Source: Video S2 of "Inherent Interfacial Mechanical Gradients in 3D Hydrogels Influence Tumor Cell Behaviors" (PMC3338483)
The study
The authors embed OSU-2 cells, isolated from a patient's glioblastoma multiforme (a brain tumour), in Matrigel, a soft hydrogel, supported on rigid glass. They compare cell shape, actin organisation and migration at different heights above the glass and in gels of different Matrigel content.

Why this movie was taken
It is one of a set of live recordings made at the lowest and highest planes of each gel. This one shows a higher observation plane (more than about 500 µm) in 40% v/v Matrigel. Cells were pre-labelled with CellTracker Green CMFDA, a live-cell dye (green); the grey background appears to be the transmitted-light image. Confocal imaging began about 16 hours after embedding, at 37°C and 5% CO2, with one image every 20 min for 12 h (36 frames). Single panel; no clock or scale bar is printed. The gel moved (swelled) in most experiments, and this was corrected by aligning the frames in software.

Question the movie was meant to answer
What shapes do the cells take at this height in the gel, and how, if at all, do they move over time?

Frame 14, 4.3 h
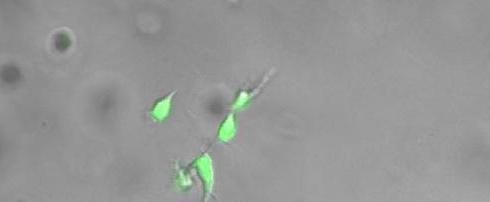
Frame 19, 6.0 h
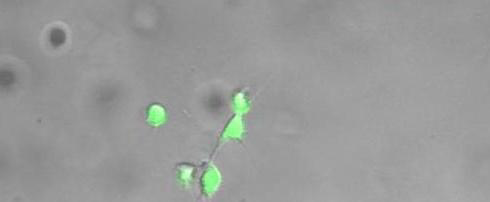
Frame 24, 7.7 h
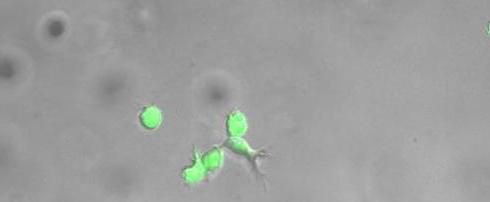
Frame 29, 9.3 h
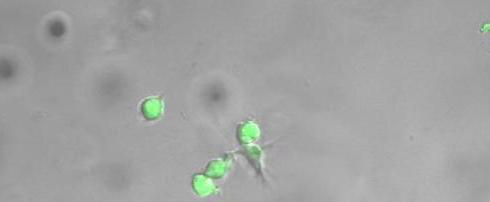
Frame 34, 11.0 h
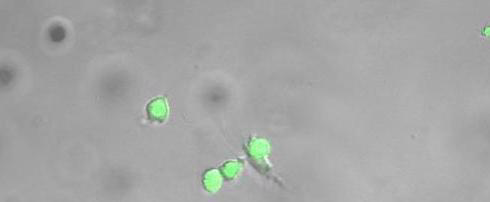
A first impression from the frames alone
A short filament stays in the gel for about 8 h after the branched cell withdraws its upper process. Seen: the branched cell has a long upper process until about 3.3 h. It then withdraws, and a faint curved line is left near its former path at 3.7 h. From about 4.0 h a short, detached line lies in roughly that place, and it can be picked out in most frames to 11.7 h with no cell visibly attached. Known: migrating cells can leave retraction fibres, shed membrane (sometimes carrying migrasomes) or proteolysed, aligned matrix tracks. Inference: the glioma process may have left a durable physical trace that later cells could follow. The notes describe losing the process but not this remnant. A debris fibre that came into focus as the gel shifted is the main alternative.

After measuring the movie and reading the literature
Tumour cell leaves a thin line behind
When one brain-tumour cell pulled back a long arm in a soft gel, a short thin line stayed where the arm had been and was still there eight hours later, but four other withdrawn arms in the same movie left no lasting line.

What could not be tested comes first. The process hides the site until it withdraws, so an older fibre beneath it cannot be excluded; there is one focal plane and no label for membrane or matrix; and the effect is one event. Of five process withdrawals followed in this movie, one leaves a lasting line; the pair's process leaves a faint line that is gone within a few frames, and three from the compact cell leave nothing visible.

That one line is real. A branched glioma cell pulls in its upper process, and at frame 11 (3.3 h) a thin line lies just beyond the retreating tip. It is still there at frame 36. It exceeds the 95th percentile of empty-gel windows in 21 of 25 frames, though not always their maximum. Its contrast flips at frames 22-25, as for a thin object crossing focus (inference). In registered averages only 1 of 234 and 1 of 226 cell-free peaks match it, each at a round dark body rather than a fibre.

It probably belongs to the process. Before withdrawal the axis lay at 46-55 degrees; the line lies at 40-60. The offset is 0.3-3.1 px with the nearby landmark, but 2.7-5.8 px with a more distant one at another depth. Timing, angle and site agree within the limits set by uneven gel movement. Against this, focus was shifting toward the cell just then, four withdrawals left no lasting line, and S8 contains a cell-free fibre from its first frame. I put a process-made trace at about 0.75.

Of five other movies opened, one gives clear support: in S1 a long cell moves away and fine, partly double lines remain along its former rear process, above every parallel control in five of five frames tested. S4 and S8 are suggestive; S3 and S6 show no clear case.

The material, membrane or matrix track, is unknown. No cell follows the line, so guidance is untested.

The paper mentions only process extension and retraction. Figure 6 is too small to show the line and Figure 7 plots speeds. Elsewhere, fibroblast tracks stable for days and similar structures in 3D collagen are the nearest opened result, with tumour-cell trails and glioblastoma retraction fibres close by. What remains new is small: one withdrawn glioma process in Matrigel with a trace lasting eight hours.

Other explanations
1) Pre-existing fibre or debris under the process, about 0.2. For: S8 fibre from frame 1, hidden site, focus change, and 4 of 5 withdrawals without a lasting line. Against: timing, angle and site together; no comparable fibre elsewhere in this field. 2) Thin living protrusion of a cell out of plane, about 0.03: no attachment seen, but a fainter lower extension is hinted at in frames 13 and 20. 3) Compression or noise, under 0.02: 21 of 25 frames above the null 95th percentile, and clear in registered averages. Within the main explanation, membrane and matrix track cannot be separated; I lean to membrane about 0.6 to 0.4 (inference).

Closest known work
Nearest opened: PMC10431708 (passages): fibroblasts leave membranous tracks from retraction fibres, stable for days on glass, with similar structures along paths in 3D collagen. Same: lasting linear material in a cell's wake, also in 3D. Differs: fibroblasts, collagen, membrane label, migrating cell rear. PMC9091308 (passages): breast cancer cells leave hyaluronan/EV-rich trails that followers use, with 3D and chick-membrane support. Differs: cell type, identified composition, followers. PMC10826056 (passages): retraction fibres and migrasomes of U87MG and LN229 glioblastoma cells; same tumour type, but the passages read describe no trail in a gel. Openings only: PMC7190671 (exosomes from migrating cells in 3D); PMC11081009 (retraction fibres also left by retracted protrusions). What is left as new: one glioma process in Matrigel, withdrawn without the cell body passing, and a trace lasting 8 h.

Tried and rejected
Looking for the line before frame 10 failed as a test, since the process itself gives the response. Exact sub-2-px coincidence is not claimed because landmarks at other depths disagree. A first ridge script printed nothing and was replaced. My first report said S8 shows no trace; a closer look finds speckles where its left process had been in frames 7-12, and a process extending leftward there again at 12-13. This is one short-lived, unmeasured event, and it may be the still-attached process thinning, so it is not counted. A second faint line from the pair in frames 27-36 is still attached and not pursued. S6 withdrawals and S4's left cells show no clear lasting line.

